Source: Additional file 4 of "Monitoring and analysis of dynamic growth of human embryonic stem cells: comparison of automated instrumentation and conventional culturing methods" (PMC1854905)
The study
The authors culture human embryonic stem cells (lines HS237 and HS293) inside an automated incubator-microscope (Cell-IQ), record colonies continuously, and use machine vision to classify image areas as feeder layer, undifferentiated or differentiated. They compare a conventional serum-replacement medium with a xeno-free X-vivo 10 medium.

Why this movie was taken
It is the example of a colony in conventional medium. Cells were seeded as small aggregates on a layer of gamma-irradiated human foreskin fibroblasts (feeders). Imaging is label-free phase contrast in greyscale (10x objective, green LED), a single view; larger fields are stitched from several positions. The recording runs from day 3 to day 7 after passaging; the paper gives one image every 40 to 60 min. Many frames in the file are repeats. There is no printed clock or scale bar, and which of the two lines is shown is not stated.

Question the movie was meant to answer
How do the colony's size, outline and appearance, and the surrounding feeder layer, behave over these days in conventional medium?

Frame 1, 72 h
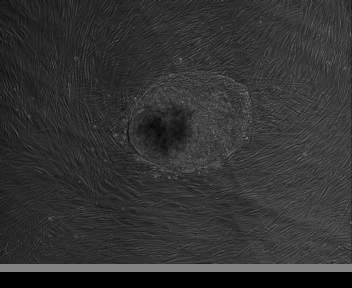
A human embryonic stem cell colony sits here on a confluent sheet of foreskin fibroblasts. Irradiation has stopped the feeders dividing, but they still supply matrix and secreted factors that, with the medium, support self-renewal. The stem cells divide and, in such cultures generally, adhere tightly through E-cadherin, so a colony expands as one epithelial-like sheet rather than scattering. The recording asks how far this colony grows in conventional medium by day 7, whether it keeps a compact outline and uniform texture or shows signs of differentiation, and how the feeders respond.

At day 3 the seeded aggregate has attached and formed a cohesive oval colony with a mostly smooth, sharp border. Most of it is a fairly even, finely granular sheet of small packed cells, consistent with undifferentiated growth, though phase contrast cannot prove pluripotency. Toward one end the colony is thick enough to block light; this dark mass is probably the remnant of the seeded clump or piled-up cells, but early differentiation or dying cells could look similar. The feeders are long, aligned in swirling bundles, and in places curve along the colony margin, perhaps displaced by its spreading. Small rounded bodies along parts of the border are probably loose or dying cells.

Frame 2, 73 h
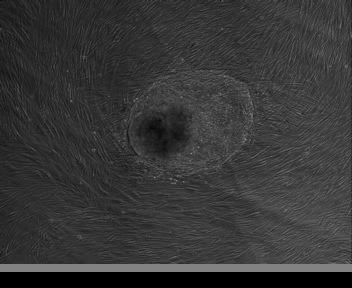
The colony stays one cohesive sheet and has perhaps begun to creep outward: its margin sits slightly further over the feeders at the end away from the dark mass, while the opposite end hardly moves. One hour is a small fraction of a human embryonic stem cell cycle, typically a day or more, so division could add only a few percent of area. A shift this small could equally reflect spreading of flat edge cells, and later frames must confirm it. The border remains smooth and the thin region finely granular, with no cells visibly leaving. The dark mass keeps its size and place, so it is a stable thick part of the colony rather than a passing clump.

The feeders are not static. Individual fibroblast outlines beside the colony have shifted, but their bundles keep the same orientation. Irradiation blocks division, not motility, so these cells probably slide along their aligned neighbours while the layer stays confluent.

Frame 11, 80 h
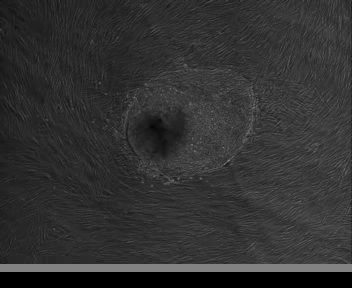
The colony is growing slowly and holding together: over seven hours it widens by only a few percent, a little at both ends, so the earlier hint of one-sided creep is not upheld. Jitter between frames is nearly as large, so this is at most modest expansion. Some new cells may be adding density or thickness rather than area.

Along the border farther from the dark mass, the lower edge sharpens from a diffuse band into a crisp bright line. The edge cells there have probably thickened or tightened against the feeders, perhaps through actomyosin tension along the rim, though focus could contribute.

Scattered bright points inside the sheet change position and become more numerous around the dark mass. They are probably cells rounding up to divide or die; this interval is too coarse to tell which. The dark mass keeps its footprint, but its two lobes are less distinct, perhaps as cells fill the cleft; dimmer illumination exaggerates this. The feeders stay confluent and aligned.

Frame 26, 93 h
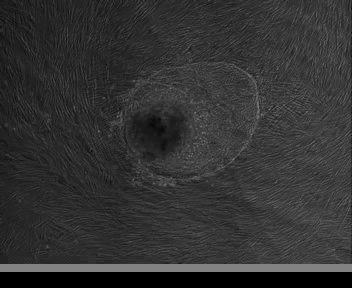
The colony is now clearly expanding as one coherent sheet. It gains very roughly a tenth in area over 13 hours, mostly at the end away from the dark mass and along the adjoining upper border. Gradual advance across this interval makes real growth more likely than jitter. If the cells divide about once a day or somewhat slower, as is typical for this cell type, area lags behind division, so crowding, thickening or cell death probably absorbs part of the gain.

The advancing margin changes from an uneven, broken edge to a smooth, continuous bright arc. Tight cell-cell adhesion and tension along the rim could round it this way, and no cells visibly scatter outward. The feeders yield at this front without opening a gap, being displaced or overgrown.

The dark mass becomes slightly broader and more even, favouring local piling-up over a passive clump remnant. Bright points gather in the sheet beside it, consistent with rounded dividing or dying cells; neither differentiation nor death is established.

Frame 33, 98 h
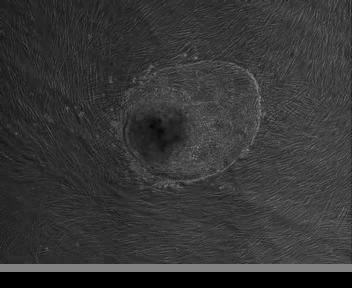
The colony keeps growing as one sheet, but slowly: over five hours its margin advances by at most a few percent of its width, most plausibly at the end away from the dark mass and along the upper border. This is near the jitter limit, but it continues the earlier trend. No cells visibly stream out, and the far rim stays a continuous arc, consistent with tightly joined edge cells.

The sheet is not uniform in depth. Granular, bright-dotted cells beside the dark mass meet a smoother, faintly striated upper zone along a ridge that becomes easier to trace. The upper zone is probably thinner, perhaps with feeder fibres showing through, while cells pile up nearer the mass. The dark mass's lower notch continues to fill in, which fits piling-up but does not exclude differentiation or death.

Small bright bodies become more conspicuous outside the upper border near the mass. They are probably shed or dying stem cells or rounded feeders; the surrounding feeder layer remains confluent and aligned.

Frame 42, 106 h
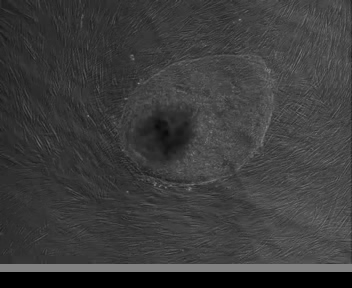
The colony keeps expanding as one sheet: it widens by roughly a tenth and gains somewhat more in area over eight labelled hours, most of it in the first two recorded images. At the first of these, many loose bodies around the border and bright points in the sheet vanish, and the feeder texture changes about as much as it usually does over two or three images. This suggests an uneven gap in recording, perhaps with medium exchange and washing, so the larger step need not mean faster growth. Even at face value, cells dividing about once a day could add this much area, so edge-cell flattening is possible but not required.

The far margin changes from a round arc to a blunt corner, so its cells no longer advance evenly, perhaps because feeder bundles resist unequally. The bright rim dims, consistent with flatter edge cells, though contrast also falls.

A thin band now separates the dark mass from its nearest border, so growth includes that end. The mass keeps its approximate width, and its two lobes are visible again, weakening my earlier reading that piling-up was filling the notch. Feeders remain confluent, and a few bodies line the lower border, probably newly shed cells.

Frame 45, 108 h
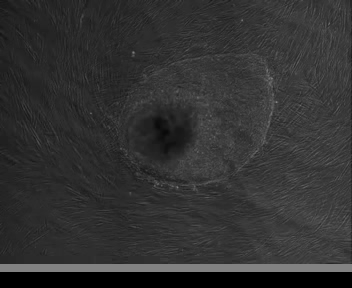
The colony advances only slightly over these two hours, by about two percent in area, which for a single image step is near the tracing limit. That is a normal increment for this colony, so the larger gain in the previous interval fits an uneven recording gap better than a burst of proliferation that has now stopped.

The rim changes more than the area does. Along the upper border nearest the dark mass, the crisp edge becomes faint and broken, with fibrous texture reaching up to it. Edge cells there have probably flattened, or feeders are pressing against or overlapping them, though dimmer illumination and focus could contribute. The corner at the far end keeps a distinct rim, and no cells visibly scatter.

A few discrete bright points stand out again in the sheet beside the dark mass, probably cells rounding up to divide or die. Small bodies still line the lower border, consistent with continued shedding. The dark mass keeps its lobes and approximate footprint, and the feeders remain confluent and aligned.

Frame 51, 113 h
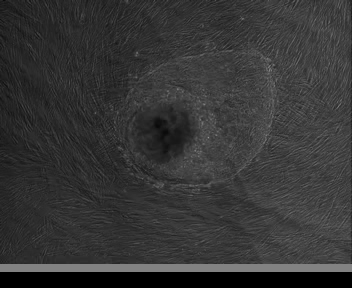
The colony is sorting more clearly into a thick centre and a thin outer sheet while it keeps expanding, by roughly six percent in area over these five hours. Bright points multiply into a crescent hugging the dark mass, bounded above by a curved ridge. Cells there are probably rounding up to divide or die, and the concentration beside the thickest region would suit crowding or poor nutrient access. No individual division or death can be followed, so the balance between them stays open.

Beyond the crescent, fibrous texture now shows through the sheet, consistent with flattened stem cells over feeders, although sharper focus helps. The far rim broadens from a fine line to a diffuse, partly doubled band, suggesting its edge cells are spreading. The small gain is spread around the outline, a little at the upper border and at the end nearest the mass, rather than led by one front. The upper border near the mass is a clearer line again, so the faint edge I noted at 108 h was not lasting flattening or feeder overlap.

The dark mass looks rounder but does not enlarge. Feeders remain confluent and aligned.

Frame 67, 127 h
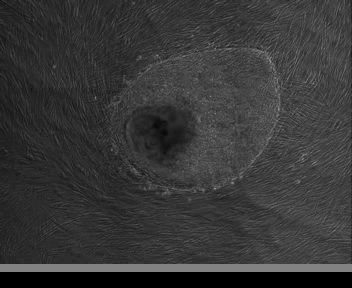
The colony expands steadily as one sheet, gaining roughly a tenth in area over 14 hours, with small advances on several sides. That is slow for cells that typically divide about once a day or somewhat slower, so much of any new growth is probably going into density rather than area.

The sheet supports this: bright points disperse from their crescent across the sheet, the ridge becomes hard to trace, and granular texture replaces most of the fibrous zone, chiefly in the last hours. Cells have probably filled in the thinner region, so the contrast between thick centre and thin outer sheet I described at 113 h has weakened, though focus may contribute. The far rim tightens from a doubled band into one crisp line, so edge cells have probably become compact again.

The dark mass enlarges by about a fifth, chiefly toward its nearest border, and shows loop-like internal detail. The sharp curved edge on that side is probably not new: a curved line has lain close to this position since it coincided with the colony's border at 72 h, and the thin margin has since grown out beyond it. Piling-up or folding behind this old border would explain it; differentiation remains possible but unproven. More small bodies line the border, probably shed or dying cells, and a few appear among the otherwise confluent feeders.

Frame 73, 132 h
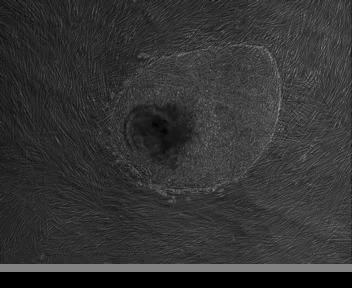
The colony advances slightly and unevenly as one sheet. Its upper border pushes outward by roughly two percent of the colony's height, straightening toward the small bodies beside it, while the far and lower margins stay within jitter. Edge cells there are probably spreading under pressure from growth behind them. The rim stays crisp around the far corner but turns faint and fibrous on the side nearest the dark mass, where stem cells may be flattening or interleaving with feeders.

The dark mass reorganises and enlarges by roughly a tenth as its flanks darken, so piling-up or thickening probably continues. Its curved edge develops into nested arcs, and the small loop I noted at 127 h opens into a broader, rounded profile. This suggests folding or a developing cavity within piled-up cells. Such structures can accompany early differentiation, but phase contrast cannot establish it. The ridge above the mass shows again at 129 h. A faint dark patch in the sheet away from the mass lies where one was already visible at about 118 h, so it is possibly a persistent local thickening rather than a new one.

Bright bodies among the feeders mostly disappear, so they were probably loose cells or debris rather than progressive feeder death; the layer remains confluent.

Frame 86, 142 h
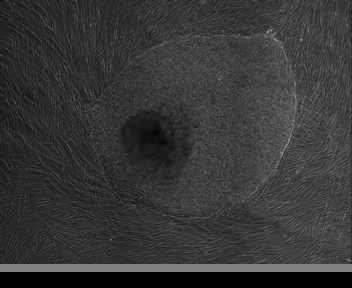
The colony grows by only a few percent for most of this interval, then gains roughly 40 percent in area between two consecutive recorded images. Neither division nor spreading is likely to do that in the couple of hours the labels allow. At the same step bodies along the lower border vanish, the view shifts slightly, and the feeder texture changes more than it typically does over a dozen earlier images. The recording therefore very probably has a long gap, perhaps with a medium change, and no growth rate can be read from it.

Whatever the true time, the stem cells have expanded outward on all sides as one sheet, most along the upper border once the shift is allowed for, and with a much wider band between the dark mass and its nearest border. The sheet is now evenly granular, suggesting that proliferation has filled it as it spread.

The dark mass behaves differently before and after the gap. It enlarges by roughly a seventh up to the jump, reaching nearly twice its starting area, so until then it has about kept pace with the colony. Across the jump it gains nothing and may shrink a little, so growth there lies in the thin sheet. Its nested arcs persist until the jump, then blur, weakening my fold or cavity reading, though focus may differ. The faint patch I noted at 132 h did not persist as a distinct thickening.

Feeders remain confluent, with bundles curving around the enlarged colony.

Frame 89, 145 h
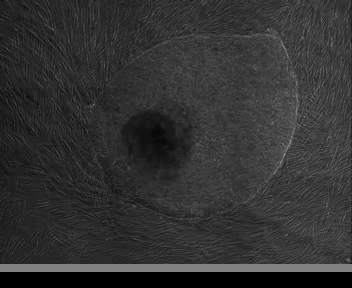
The colony nearly pauses after its apparent jump: over these three hours the far rim moves outward by about one percent of the colony's width, within jitter. This supports reading that jump as a recording gap rather than a sustained burst of proliferation. The corner between the upper border and far rim becomes more pointed, while the rim beside it straightens, so edge cells there are probably spreading unevenly against the feeders or pulling taut along a shared margin.

The dark mass looks rounder and more evenly dense because its paler flank toward the sheet darkens, while its overall footprint changes little. Cells may be piling up or compacting there, though dimmer illumination exaggerates this; differentiation remains unproven.

On the side nearest the mass, the granular band looks slightly narrower and a few bright bodies appear at its edge. Feeders may be overlapping a thin margin there, with some cells rounding up or being shed, but true retraction is uncertain. The feeders remain confluent and aligned.

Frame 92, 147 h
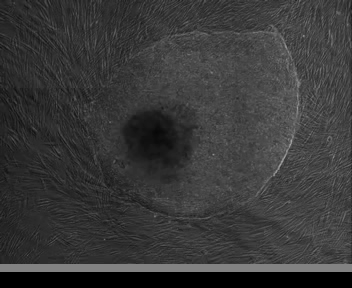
The colony stays nearly still as one sheet. Its upper border seems to move outward, but the feeders just outside it shift almost as far in the same direction, so the real advance over these two hours is at most about half a percent of the colony's height. The loop-shaped body among the feeders beyond the far rim hardly moves, but it cannot serve as a reference for the upper border, because the field is stitched from separate views that jitter independently. The far rim gains almost nothing. The upper border looks gently scalloped rather than straight, so small groups of edge cells may be pushing forward at different rates where the feeders yield, still joined to their neighbours.

On the side nearest the dark mass, granular texture again reaches the bright bodies at the margin. This weakens my 145 h suggestion of retraction or feeder overlap there, although brighter illumination helps reveal it.

The dark mass keeps its main footprint, but its flank toward the sheet looks more ragged, with a short dark projection. Cells may be piling up locally; differentiation or death remains possible. A few bright points in the sheet could be dividing or dying cells. The feeders remain confluent and aligned.

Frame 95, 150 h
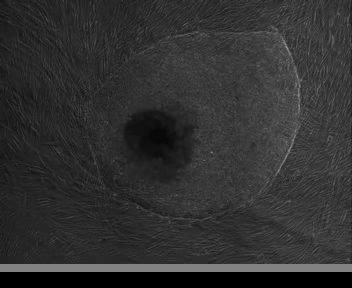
The colony continues its slow spread as one sheet. The far and lower-far rim edges outward by about one percent of the colony's width in three hours while the dark mass stays in place, so this is close to jitter. The upper border holds its position, and the scallops I noted at 147 h largely smooth out, so any uneven pushing by groups of edge cells was brief. Toward the lower border the rim dims and partly doubles, where edge cells may be flattening over feeders, though dimmer illumination contributes.

One bright point in the sheet beside the dark mass remains at nearly the same place. If it is the same cell, it is more likely dying or debris than dividing, since mitotic rounding usually lasts around an hour. Small bodies stand out more along the lower border, consistent with shedding.

The dark mass keeps its footprint and ragged flank; its short projection blurs without extending, so it gives no evidence of outgrowth. The feeders remain confluent and aligned.

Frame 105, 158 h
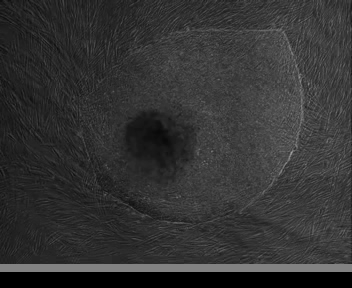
The colony keeps spreading slowly as one sheet, widening by about three percent over eight hours. The far rim advances toward the loop-shaped feeder body, which stays in place, and the margin nearest the dark mass also shifts outward, so this is unlikely to be drift alone. The upper border straightens into a sharp corner, suggesting tension along joined edge cells. A small notch that persists in the lower-far rim shows neighbouring stretches of that edge advancing unequally, perhaps where a feeder bundle resists. Feeder-like striations just inside the rim suggest a thin, overlapping edge.

Beside the dark mass, the bright point I followed earlier stays at nearly the same place for all eight hours, strengthening the reading of a dead cell or debris over mitosis. More points cluster there by 156 h and remain at 158 h, perhaps dying cells near the thickest region.

The dark mass keeps its footprint but looks paler and more mottled, perhaps from loosening, though brighter illumination contributes. The feeders remain confluent and aligned.

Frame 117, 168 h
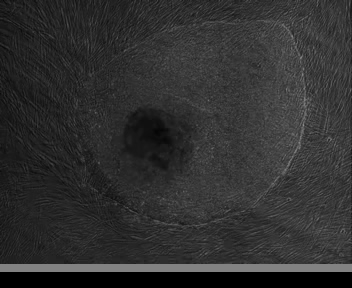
The colony ends day 7 still growing as one cohesive sheet. Its upper border advances stepwise by about three percent of the colony's height over ten hours relative to the feeders just outside it, so this is real growth, and area rises by roughly six percent. The far rim gains only about one percent of the width. The sharp corner rounds off in the last few hours, and the notch in the lower-far rim smooths as that edge moves outward. Lagging edge cells have probably caught up, and the tension I suggested at 158 h has eased or been redistributed.

On the side nearest the dark mass, the rim loses its crisp line late on, perhaps through thinning or feeder overlap.

The bright points beside the mass largely disappear, perhaps shed, cleared or out of focus. The mass keeps its footprint but resolves into dense lobes with a paler flank, and a faint ridge reappears beside it. This suggests internal reorganisation; differentiation remains unproven. The rest of the sheet stays evenly granular, and the feeders remain confluent and aligned.

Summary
Human embryonic stem cells grow here as one cohesive sheet on growth-arrested fibroblasts, which are known to supply matrix and self-renewal factors. Edge cells probably advance as proliferation and spreading push the sheet outward, displacing or overgrowing the feeders. At 72 h the colony is a small oval with a dark, thick mass toward one end. It expands fairly steadily, usually by two to four percent per recorded image, to about 1.5 times its starting area by 98 h and twice by 127 h. A jump of about 40 percent just before 142 h almost certainly marks a recording gap, because the feeder texture turns over there more than in a dozen ordinary images; a smaller gap after 98 h is likely, so local rates are unreliable. By 168 h the colony covers very roughly 3.5 to 4 times its starting area, with no visible scattering. Texture varies at first: a bright-dotted zone forms beside the mass by 113 h, then most of the sheet becomes evenly granular. The dark mass nearly doubles in area by about 141 h, roughly keeping pace with the colony, then stops enlarging; its share goes from about a fifth to about a tenth, mainly across the gap. Feeders stay confluent and realign around it.

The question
The movie answers the question partly. It clearly shows size and outline: one continuous colony enlarges through 72, 98, 127, 145 and 168 h, changing from an oval to a larger, blunt-cornered shape. The far rim stays crisp, while the margin nearest the dark mass becomes indistinct (145 and 168 h). Most of the sheet becomes evenly granular, consistent with undifferentiated growth, but the persistent dark mass remains unexplained. Feeders remain confluent, shifting and curving around the colony without opening a gap. The movie cannot establish pluripotency, separate division from spreading, or give reliable growth rates, and one colony per medium supports no firm comparison with X-vivo 10.

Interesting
First, the dark mass first grows with the colony and then stops while the thin sheet goes on expanding, and it is internally reorganised, with nested arcs at 132 h and dense lobes at 168 h. It could be piled-up, differentiating or dying cells. The change is fairly certain, but its timing is hidden in the gap and its cause is unknown. In the paper's companion X-vivo 10 movie a dark interior comes to fill much of the colony, so such darkening is not special to this medium. Confocal stacks with OCT4, lineage markers and cleaved caspase-3 would separate these.

Second, growth is nearly balanced between the two ends: the far end and the end nearest the mass advance by similar distances both before and after 127 h, although the mass sits close to one of them. The upper border gains the most after 127 h. Local feeder resistance or regional proliferation could explain this. I am moderately sure of the pattern, given the gaps and small shifts of the field. EdU labelling and gap-free tracking would test it.

Third, rim sharpness differs around the colony: crisp at the far rim, faint where feeder bundles meet the margin steeply near the mass. In feeder-free colonies of these cells, edge cells carry more active myosin and pull harder than interior cells (PMC4585749); here feeder orientation may set edge tension or overlap. The difference is clear, but the link is a guess. Patterned feeder alignment, actin and phospho-myosin staining, and laser cuts of the rim would test it.

